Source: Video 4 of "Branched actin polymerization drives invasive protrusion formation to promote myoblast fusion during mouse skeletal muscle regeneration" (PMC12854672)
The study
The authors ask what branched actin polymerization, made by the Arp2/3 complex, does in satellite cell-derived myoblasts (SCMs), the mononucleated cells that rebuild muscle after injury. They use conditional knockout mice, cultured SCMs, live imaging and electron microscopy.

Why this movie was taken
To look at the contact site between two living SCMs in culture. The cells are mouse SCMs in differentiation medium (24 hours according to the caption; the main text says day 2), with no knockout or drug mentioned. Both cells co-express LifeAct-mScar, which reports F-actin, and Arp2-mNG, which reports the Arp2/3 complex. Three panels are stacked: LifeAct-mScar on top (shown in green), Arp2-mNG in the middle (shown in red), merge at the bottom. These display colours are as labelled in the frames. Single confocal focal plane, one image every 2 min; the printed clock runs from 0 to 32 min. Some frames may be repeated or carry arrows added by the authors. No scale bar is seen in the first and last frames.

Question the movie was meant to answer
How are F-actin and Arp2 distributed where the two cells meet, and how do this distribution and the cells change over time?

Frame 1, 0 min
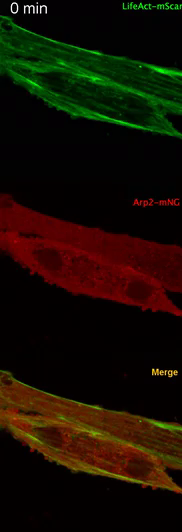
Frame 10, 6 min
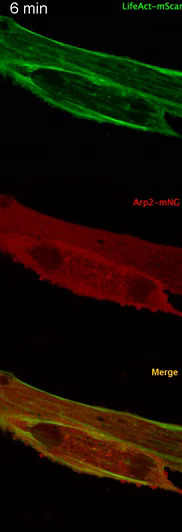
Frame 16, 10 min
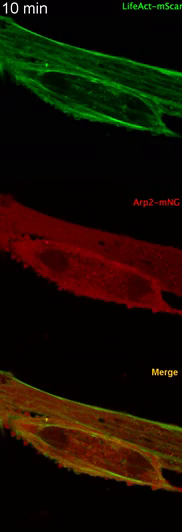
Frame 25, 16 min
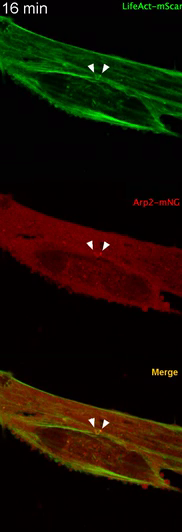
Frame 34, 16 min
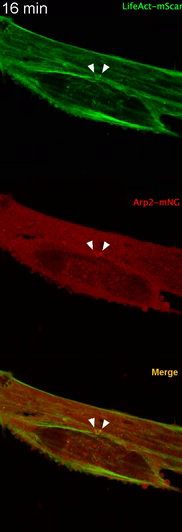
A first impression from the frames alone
The future fusion site carries a bright F-actin patch from the start, long before any matching Arp2 focus. Seen: at 0 min one of the brightest LifeAct patches on the contact lies at about the place where the prongs appear at 16 min. Bright streaks or a small mesh stay there or slightly farther along the border at 4, 6, 8, 10 and 12 min. A compact focus with both markers is distinct there only at 14 min. Inference: an adhesive or bundled actin patch may mark the site first, with Arp2/3 recruited for the last few minutes. That would be a two-step order, with site choice before branched-actin pushing. Alternative: the patch is only where stress fibres end or cross the border, and fusion there is coincidence.

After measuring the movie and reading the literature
Early actin patch does not mark fusion site
In the one cell pair filmed, a bright actin patch lies close to where two muscle precursor cells later fuse, but it wanders and no longer lies on the site in the last frames before fusion, so the movie does not show that it chooses the site.

Limits first: this is one fusion event in one movie. The decisive test, whether early actin patches predict fusion sites across many pairs, cannot be run, and no other movie of the paper carries these labels.

When two mouse myoblasts fuse here, prongs rich in actin and Arp2 are marked on their border at 16 min. The first reader saw bright LifeAct at about that place from the start and asked whether actin marks the site before Arp2/3 arrives.

The early brightness is real. The field does not drift. At 0 min the brightest spot of the border lies 4-7 pixels from the later prongs, and the site is in the brightest fifth at 5 of 6 time points up to 10 min. No Arp2 spot as strong as the 16 min one is present then: planted copies were found at every tested position from 0 to 10 min. Weaker spots could be missed.

The continuity is not there. The brightest point moves from x=94 to 80, 88, 102 and 95 within eight minutes. At 12 min the site falls to the 26th percentile and is at 46 and 45 at 14 and 16 min. All four other ways of tracing the border show the 12 min drop, but one puts the site back at 67 and 80 afterwards. The bright stretch did not clearly vanish: at 12 min it lies about 8 pixels away. The measure is also blunt, since a planted patch of moderate strength reaches only the 63rd percentile at 12 min and the visible prongs do not score high at 16 min. Over 0-10 min, 11% of border positions rank as high as the site, so coincidence is a fair account. Strands from both sides converge there; cable geometry as the cause is inferred, not tested.

Another order remains open: spots with both markers at x=118, 110 and 100 at 10, 12 and 14 min, before strong Arp2 at x=100 at 16 min. They are weak, and two-minute sampling cannot link them.

Timing at the end needs care. Between 14 and 16 min Arp2 falls in the invading cell and rises in the receiving cell, so mixing may already have begun in the frame the paper presents as before fusion.

The paper reports no early patch and no recruitment order; Fig. 4A shows a cable bundle along the border at 4 min. In Drosophila the formin Diaphanous is known to act upstream of Arp2/3 at fusion sites, so even a confirmed order would extend a known idea. I score this low.

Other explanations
1. Two-step site marking (actin first, Arp2/3 later). For: site bright at 5 of 6 early time points, strong Arp2 focus only at the end, displacement at 12 min only about 8 px. Against: wandering, off the site at 12-16 min, 11% chance level, n=1, weak Arp2 foci would be hidden by the cytosolic Arp2-mNG. About 12%.
2. Transient two-marker foci at several positions, one succeeding, or one sliding focus. For: spots with both markers at x=118 (10 min), 110 (12 min), 100 (14 min), then Arp2 at 100 (16 min). Against: z only about 2.3-2.8, other peaks coexist (x about 134), 2 min sampling cannot link them. About 15%.
3. Focal-plane change brings different cables into view. For: the caption says single plane while Methods describe projections. Against: no drift, nuclear and interior LifeAct levels steady. About 8%.

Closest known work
Nearest opened: PMC4546610 (Deng 2015, passages read): in Drosophila the formin Diaphanous acts after adhesion and upstream of Arp2/3 and is needed to build the F-actin focus. Same: linear-actin factor before Arp2/3 at the fusion site. Differs: genetic order in fly embryos, Dia has the same dynamics as the focus; no early bright patch predicting the site in mouse cells. 
PMC4256407 (passages read): fly live imaging; dynamic actin protrusions and foci precede fusion, with Dia and Arp3 at the site; no prediction test. 
PMC11634477 (passages read): invadosome components at fusing C2C12 tips; no order relative to Arp2. 
PMC13703696 (review, passages read): formin-Arp2/3 cooperation, cadherin-actin organisation. 
PMC12854672 (source, opened): same event, prongs only. 
Lu 2024, cited for the constructs, was not found by the searches and not read. 
Left as new: only the untested idea that an Arp2-poor bright stretch predicts the site in mouse cells; this movie does not establish it.

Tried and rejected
Global drift as cause of the wandering: rejected, shifts at most 0.5 px up to 16 min. Border tracing as cause of the 12 min drop: rejected, five measures agree; not for the 14-16 min values, where one of four alternative traces disagrees. 'The patch vanishes': replaced by 'is displaced about 8 px' after the shift test. Blindness to Arp2 foci: rejected for 16 min-sized foci, not for weak ones. Saturation: 5 pixels at 0 min; 36 at 16 min include the white arrows. First script failed on an import.
Side result: between 14 and 16 min Arp2 steps from invader to receiver (invader 85 to 74, receiver 84 to 103, invader border layer 109 to 83) while interior LifeAct and nuclear levels stay flat and whole-field Arp2 is unchanged (83.1 to 82.7). Mixing may have begun by the 16 min prong frame; a partial focus change is not excluded.

